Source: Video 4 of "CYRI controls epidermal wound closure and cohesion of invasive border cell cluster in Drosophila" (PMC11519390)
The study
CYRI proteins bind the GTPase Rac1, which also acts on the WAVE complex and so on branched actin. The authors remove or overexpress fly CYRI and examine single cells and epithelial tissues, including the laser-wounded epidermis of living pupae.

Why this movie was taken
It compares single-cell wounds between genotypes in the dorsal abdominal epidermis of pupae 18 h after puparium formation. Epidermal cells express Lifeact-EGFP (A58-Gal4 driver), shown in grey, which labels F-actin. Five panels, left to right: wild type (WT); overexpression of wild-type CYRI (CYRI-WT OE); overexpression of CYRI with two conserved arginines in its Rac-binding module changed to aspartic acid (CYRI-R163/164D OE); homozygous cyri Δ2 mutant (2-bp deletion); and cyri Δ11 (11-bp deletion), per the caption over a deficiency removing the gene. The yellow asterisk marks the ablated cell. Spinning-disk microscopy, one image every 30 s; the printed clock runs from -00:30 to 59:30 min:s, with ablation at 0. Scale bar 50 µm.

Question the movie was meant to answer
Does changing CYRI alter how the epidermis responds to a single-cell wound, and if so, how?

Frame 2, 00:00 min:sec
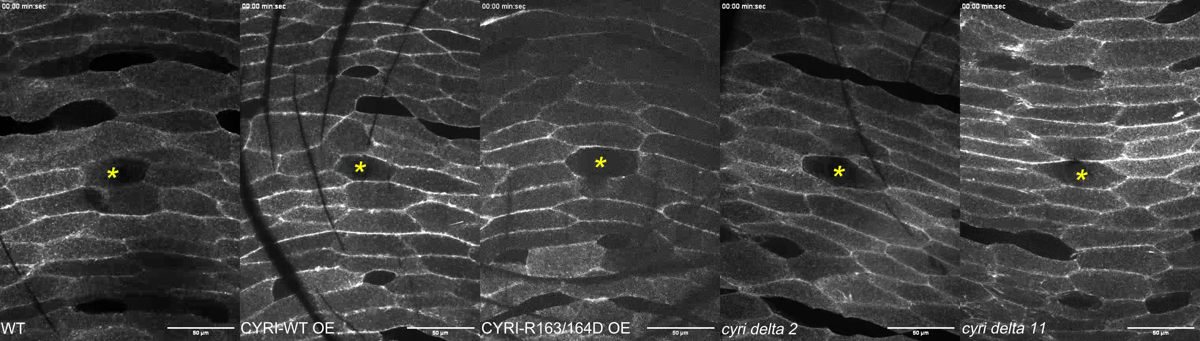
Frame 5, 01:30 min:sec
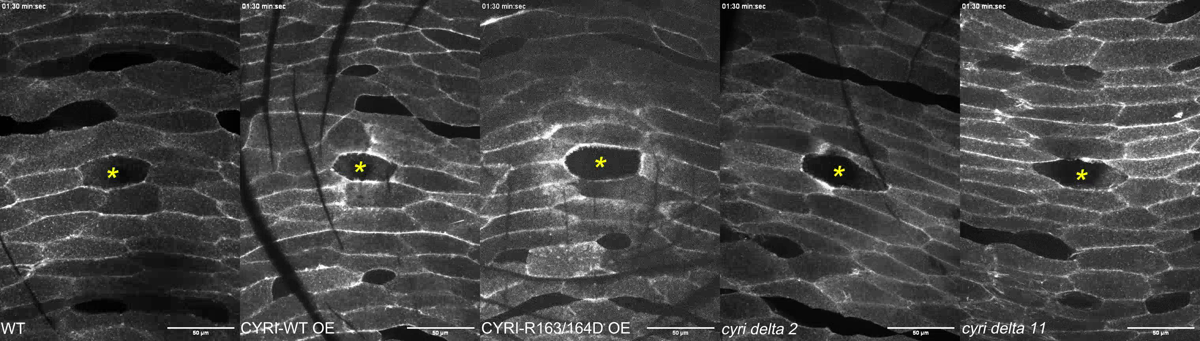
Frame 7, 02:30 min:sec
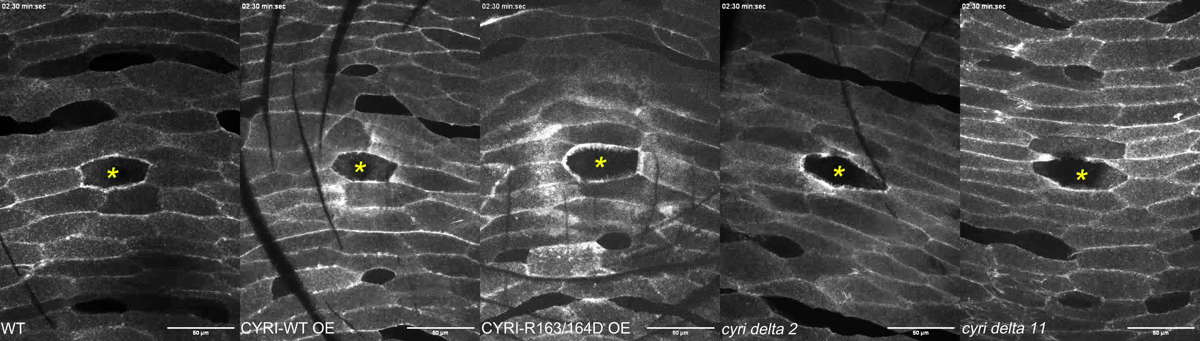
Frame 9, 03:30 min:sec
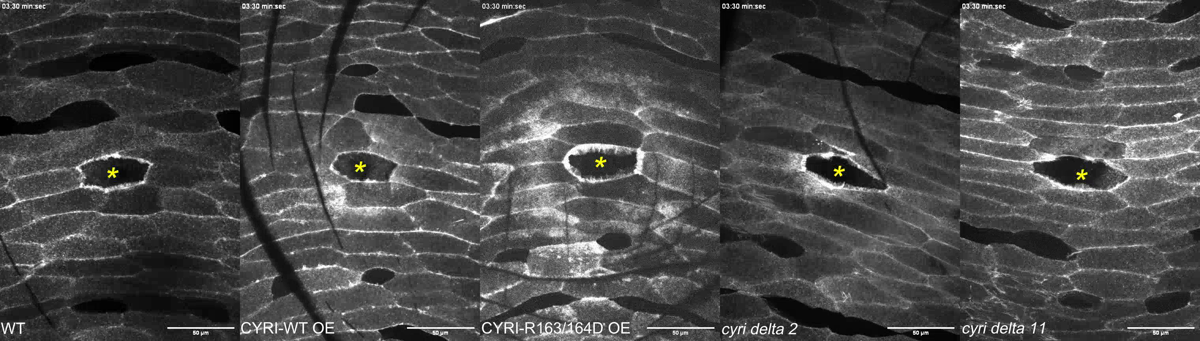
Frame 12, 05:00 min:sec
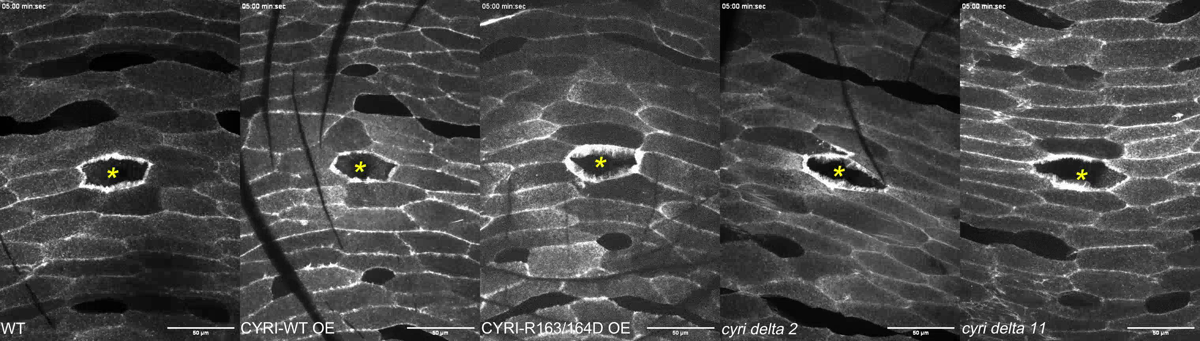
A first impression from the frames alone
An F-actin response travels outward over cell surfaces in R163/164D and is almost absent in wild type. The frames show diffuse surface Lifeact rising near the R163/164D wound by 1:00-2:30. It then appears as arcs and individual brighter cells farther out by 3:30-4:30, and fades inside as it moves on. CYRI-WT OE and Δ2 show milder near-wound rises, and wild type almost none. Wound-induced calcium spreading between epithelial cells is established; an actin wave that depends on CYRI state is inference. Because CYRI-WT OE also responds, more than simple CYRI dose may matter, for example reporter level, damage size or overexpression itself.

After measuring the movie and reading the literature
Slow actin signal spreads outward from single-cell wounds
In 4 of 11 filmed fly pupae with a single-cell laser wound, a ring of brighter F-actin reporter spread slowly (about 0.2 to 0.3 µm per second) through rows of intact neighbouring cells, and one animal per genotype cannot say whether wound strength, an added CYRI transgene or something else decides when it appears.

Cause is untested here: one animal per genotype, no matched damage, no calcium or neutral marker. What is seen is a travelling ring of Lifeact in 4 of 11 distinct panels.

In the CYRI-R163/164D panel the surfaces of intact cells around the wound brighten, and the brightening moves outward and fades behind itself. From the wound edge, half-maximum arrival moves from 0.5 to 2.7 min over 44 µm, 0.29 µm/s, in all four directions. Junctions stay distinct while interiors brighten, which argues against simple defocus. Wild type is nearly flat beyond 12 µm, but the wild type clip of Videos 3 and 4 appears to be one pupa.

The ring is not special to R163/164D. It also appears with CYRI-WT overexpression and in mutants rescued with normal or arginine-mutant CYRI, and not in Δ2, Δ11 or the unrescued mutant. So neither CYRI activity nor loss of Rac binding orders the panels. Two explanations remain, and they are confounded. Early tissue recoil correlates with the size of the response (rho 0.90 over eight non-RNAi panels; 0.71-0.81 by a second method), including within the panels that lack a transgene. Yet presence of a CYRI transgene separates ring from no ring perfectly, 4 of 4 against 0 of 4, while recoil does not: CYRI-WT overexpression has a ring with no net strip recoil, and Δ11 and the mutant recoil more without one. Wound area does not predict the response, and arp3 RNAi brightens late without recoil or travel. In Video 7 Abi-GFP brightens in the control only, although the figure marks two ablated points in both genotypes; this shows that diffuse brightening needs no CYRI manipulation but says nothing for damage, and its outward movement was not measurable.

Distal actin responses to single-cell wounds are already known in this tissue: the same laboratory reported late protrusions several rows back and a 2.2 µm/s calcium wave. Frog gastrulae show an outward apical F-actin wave, far faster. Fly laser-damage work shows that damage zones scale together and that lysed cells release a later signal. This is a new case of a known kind; what remains new is a diffuse ring several times slower than the calcium wave, so a delay or a slower cue is needed, which is inference.

The paper shows the brightening in Fig 5A,B frames, but the passages and plots I read concern the wound edge. The authors' 13-18 recordings per genotype could test recoil against transgene; showing actin assembly still needs a neutral marker.

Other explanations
1. Added CYRI transgene, either form, promotes the ring regardless of the Rac-binding arginines: about 0.3. For: the ring is in 4 of 4 panels with a CYRI transgene and 0 of 4 non-RNAi panels without, a cleaner split than recoil gives. Against: wave size also follows recoil within the no-transgene group; transgene panels include the three largest recoils, so the two are confounded; Abi-GFP control brightens without a transgene. Reporter or insertion background could equally explain it.
2. Loss of Rac binding specifically lets it travel (implied by the finding's title): about 0.07. For: the two R163/164D panels are highest (0.41, 0.44). Against: mut+CYRI-WT 0.34 and CYRI-WT OE 0.22 also travel; Δ2 and Δ11 do not.
3. Optical or geometric effect (doming, focus, cytosolic Lifeact entering the section) giving a false actin reading: about 0.15. For: Abi-GFP also brightens diffusely, fixed-mask contrast falls in two panels, and no neutral marker exists. Against: junctions stay sharp while the ring travels and relaxes in R163/164D. MBT-GFP, itself a Rac reporter and not neutral, changed at most 7% away from the wound, but with a failed wound mask.
4. Noise, splice or display scaling: below 0.02. Steps exist but are panel-wide and were kept out of the baselines.

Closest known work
Nearest, opened: PMC9076686 (Lehne 2022, same laboratory and tissue). After a single-cell wound, cells several rows back respond late with Swip-1- and Lifeact-marked lamellipodia along intact contacts, attributed to a calcium wave (2.2±0.7 µm/s, distal rows within 20 s, decaying from periphery to wound within a minute). Same: outward, delayed actin response in distal rows, without CYRI manipulation. Left as new: a diffuse surface ring with a measured speed, about 7-12 times slower than that calcium wave by half-maximum. Its movies were not available to me.
PMC10918254 (Xenopus gastrula; opened): wound-induced outward apical F-actin wave, 12-27 µm/s, alongside and sometimes uncoupled from calcium. Same kind of event; roughly 40-150 times faster.
PMC8476025 (laser damage zones, fly pupae; opened): damage radii scale together; first calcium expansion reaches about 20 µm beyond membrane damage; lysed cells release proteases for a later receptor-mediated response. No actin wave in the passages read.
PMC5140269 (calcium-mediated actin reset) and PMC3629559 (calcium flash): seen in search only. Antunes 2013 (notum actomyosin flow, recalled as inward): not found by search, not opened.

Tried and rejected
Distance from the wound centre was rejected (rim lamellipodia contaminate late peaks; slope -0.6, r -0.04). Wound area (rho 0.38, p=0.35) and baseline brightness (rho -0.29, p=0.49) do not predict wave size. The wound mask failed in Video 6 (about 61 µm²) and took in a bristle socket in Video 7 control. There the 13-29% rise peaks at about 5 min at nearly all distances, no pixels pass +50% after far-field correction, and the far field itself rose about 10%, so part may be panel-wide. My earlier use of Video 7 as evidence for a damage effect is withdrawn. Absence in wave and arp2 RNAi cannot show Arp2/3 dependence, because WT lacks the ring too.

